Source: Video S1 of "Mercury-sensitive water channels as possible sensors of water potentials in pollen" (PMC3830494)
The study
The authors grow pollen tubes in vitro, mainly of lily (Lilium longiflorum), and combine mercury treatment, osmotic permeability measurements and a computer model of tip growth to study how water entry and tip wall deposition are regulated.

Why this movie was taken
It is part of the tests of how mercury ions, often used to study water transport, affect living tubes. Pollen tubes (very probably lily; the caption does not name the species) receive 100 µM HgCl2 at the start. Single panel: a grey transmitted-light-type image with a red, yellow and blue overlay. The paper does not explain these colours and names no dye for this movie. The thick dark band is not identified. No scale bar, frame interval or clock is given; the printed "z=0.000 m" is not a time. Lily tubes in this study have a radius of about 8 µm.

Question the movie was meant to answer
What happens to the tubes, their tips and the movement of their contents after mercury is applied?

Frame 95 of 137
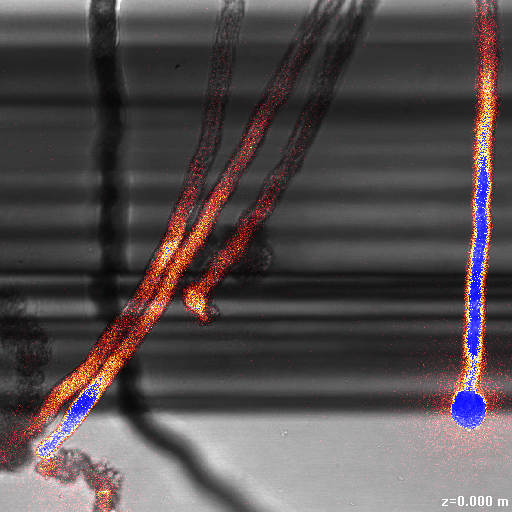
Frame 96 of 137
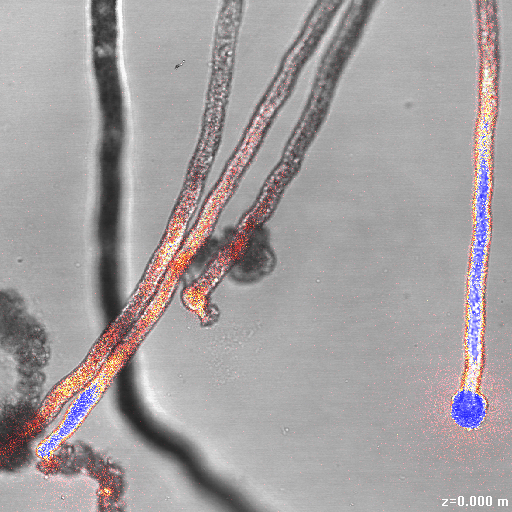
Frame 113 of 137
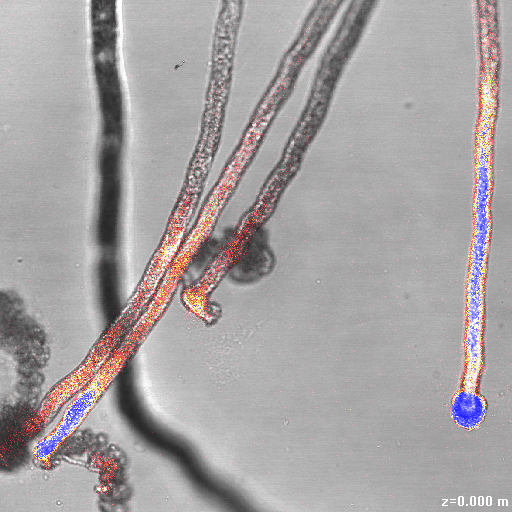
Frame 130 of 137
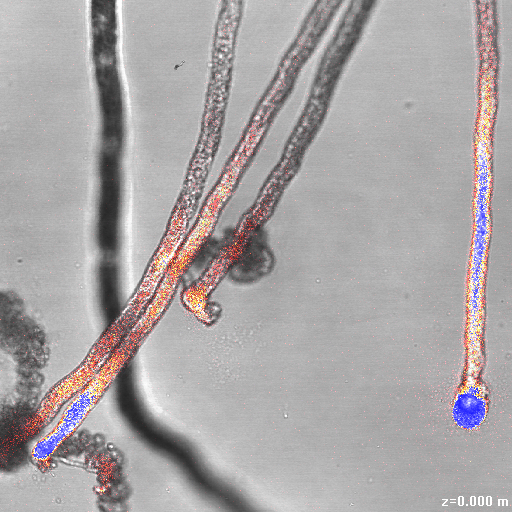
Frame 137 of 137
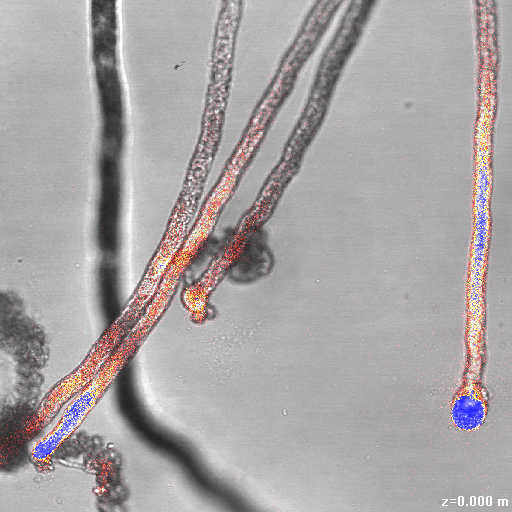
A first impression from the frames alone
Strong label stops short of the ball while granules flow past that point toward the tip. Seen: after rupture the isolated tube keeps two strongly labelled regions, the ball and a column in the shank, separated by a persistent stretch of weaker signal. Notes 11-14 record granules moving tipward, by two to three tube widths at 120-130, yet the front of the strong column does not move up to the ball; it shortens and becomes sparser. If the label were simply carried with the granules, upstream strong label should fill the gap. Inference: the label is lost, diluted or quenched as it enters the subapical stretch, for example by water entering there, exchange with medium at the leaking neck, leakage across a damaged membrane, or a chemical change such as mercury, pH or calcium acting on the signal. The gap could mark where the membrane barrier has failed.

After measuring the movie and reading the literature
One burst pollen tube loses dye behind blob
In one of the three pollen tubes whose burst tips can be seen, a stretch just behind the tip blob stays low in fluorescent label although granules keep drifting through it toward the tip; label is also seen escaping into the medium nearby, so leakage of a small dye is the simplest reading, but it does not explain the whole course.

The first reader's observation holds, in one tube. When the isolated tube bursts at frame 93, a ball forms at its tip. By frame 96, saturated pixels just behind it have fallen from 97% to 12%, while the ball stays saturated to the end. Granules drift tipward by about 17-21 pixels between frames 96 and 120, then by about three tube widths by 131 with poorer matching. The front of the labelled column holds near row 355 and then retreats to row 266. Blue is a clip, but the gap falls to orange, red and no colour. Drift, width change, bleaching and early defocus do not make it; late blur may contribute.

The premise that label should travel with granules fails more broadly than the reader noticed. Moving the frame-119 profile at granule speed misplaces both ends: by frame 131 it predicts label near the ball where none is seen, and little label upstream where most remains. A profile that simply stays put fits better. One label-poor spot does move with granules, so the method can detect transport.

Label does leave the tube. All three visible tips release a cloud at rupture; only this tube releases a second, at 121-131, while tube 3 and a far control stay flat. Debris vents near the neck then. Tube 3's shallow dip refills as its contents stop, and tube 2 shows only a brief version. The group's earlier paper describes calcein with this display in four lily tubes, and mercury effects filmed on the same confocal. A small dye can diffuse out through a broken neck faster than the slow drift carries it. This is inference; the cloud and the gap are what is seen.

The leak model has clear limits. It fits the front at 110 and 119 with freely chosen settings, misses it at 96 and 100, and fails in the surge; no setting tried fits both phases. Uneven flow across the tube, added quenching or a failing shank membrane could supply the rest, and none is tested. Sweeping-in of dim upstream cytosol was tested and is against. Subapical water entry is not supported in the quiet phase.

The source paper cites this video only for streaming until bursting, and the figures opened stop at burst counts, plumes, EM and the model. A ruptured cell losing a small dye is ordinary. The backward front during the surge remains unexplained, in one tube, from clipped colours without a clock.

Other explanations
1. Display clip only (0.05 alone): the gap falls to orange, red and no colour. The clip does hide graded change in ball and column, and the ball is thicker than the tube.
2. Focus or movement (0.05 alone): width and texture hold at onset. Late texture loss (38 to 21) allows a contribution after 120. A fixed optical sensitivity along the tube could also help to keep the upstream edge in place; the proximal tube is blurrier.
3. Bleaching (0.02): tube 3's core keeps 89-100% blue to frame 137; the isolated tube kept its label near the tip for 92 frames, though its upstream edge faded (rows 80-130, 0.37 to 0.05).
4. Quenching by entering mercury, pH or calcium (0.1, as an addition): not excluded. External clouds show real loss; ball and tube 3 stay bright in the same bath.
5. Water entry in the subapical stretch (0.05): should make granule speed rise toward the tip. Quiet-phase displacements do not (19.4 px upstream, 18-21 near the tip). Surge data too noisy to test.
6. Column swept out and replaced by dim upstream cytosol: tested and against. It predicts 0.14 blue at rows 170-190 at frame 131; 0.77 is seen. About 0.03.
7. Axial granules do not report net movement of the labelled fluid (uneven flow, stagnant left strips): possible contributor to the surge mismatch, about 0.3.
8. Spreading failure of the shank membrane: possible contributor, about 0.2; untested.

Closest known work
Nearest opened: PMC3353927 (Hill et al. 2012, same group; passages). Same: calcein entering four lily tubes, red (low) to blue (high) over transmitted light, dye first in the tips; HgCl2 effects filmed on the same Leica SP2. Different: entry into intact tubes, not loss after rupture. Left as new: only the post-rupture gap, its retreat against granule motion, and the second cloud, in one tube.
PMC2879413 (passages opened): ZmES4 makes maize tubes burst at the tip; no dye-versus-granule comparison in those passages.
PMC8910611 (passages opened): FDA staining of tubes; no leak passage found.
PMC5745230 (search result only, not opened): wounding and bulk flow in fungi; distant parallel.
Leak of a small cytosolic dye from a ruptured cell is established knowledge (not looked up here).

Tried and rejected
Raw blue fraction: white granules mimic loss; repeated with those pixels excluded. Replacement by dim upstream cytosol, offered in my first version: tested by pure transport and against. Advection-diffusion with k=0.01 per frame: at D 70 and threshold 0.5 gives 359 and 353 at 131 and 137 against 308 and 266; at threshold 0.9 it fails outright. D 150, threshold 0.9 without loss gives 282 and 286 there but 284 and 256 at 110 and 119 against 357 and 353, so no setting fits both phases. No-flow diffusion likewise fits only parts. First tube-2 regions misplaced, redone. Shifts at frames 92-96 and rows 100-140 have low correlation and are not relied on. No clock or scale bar: only pixels and frames used.

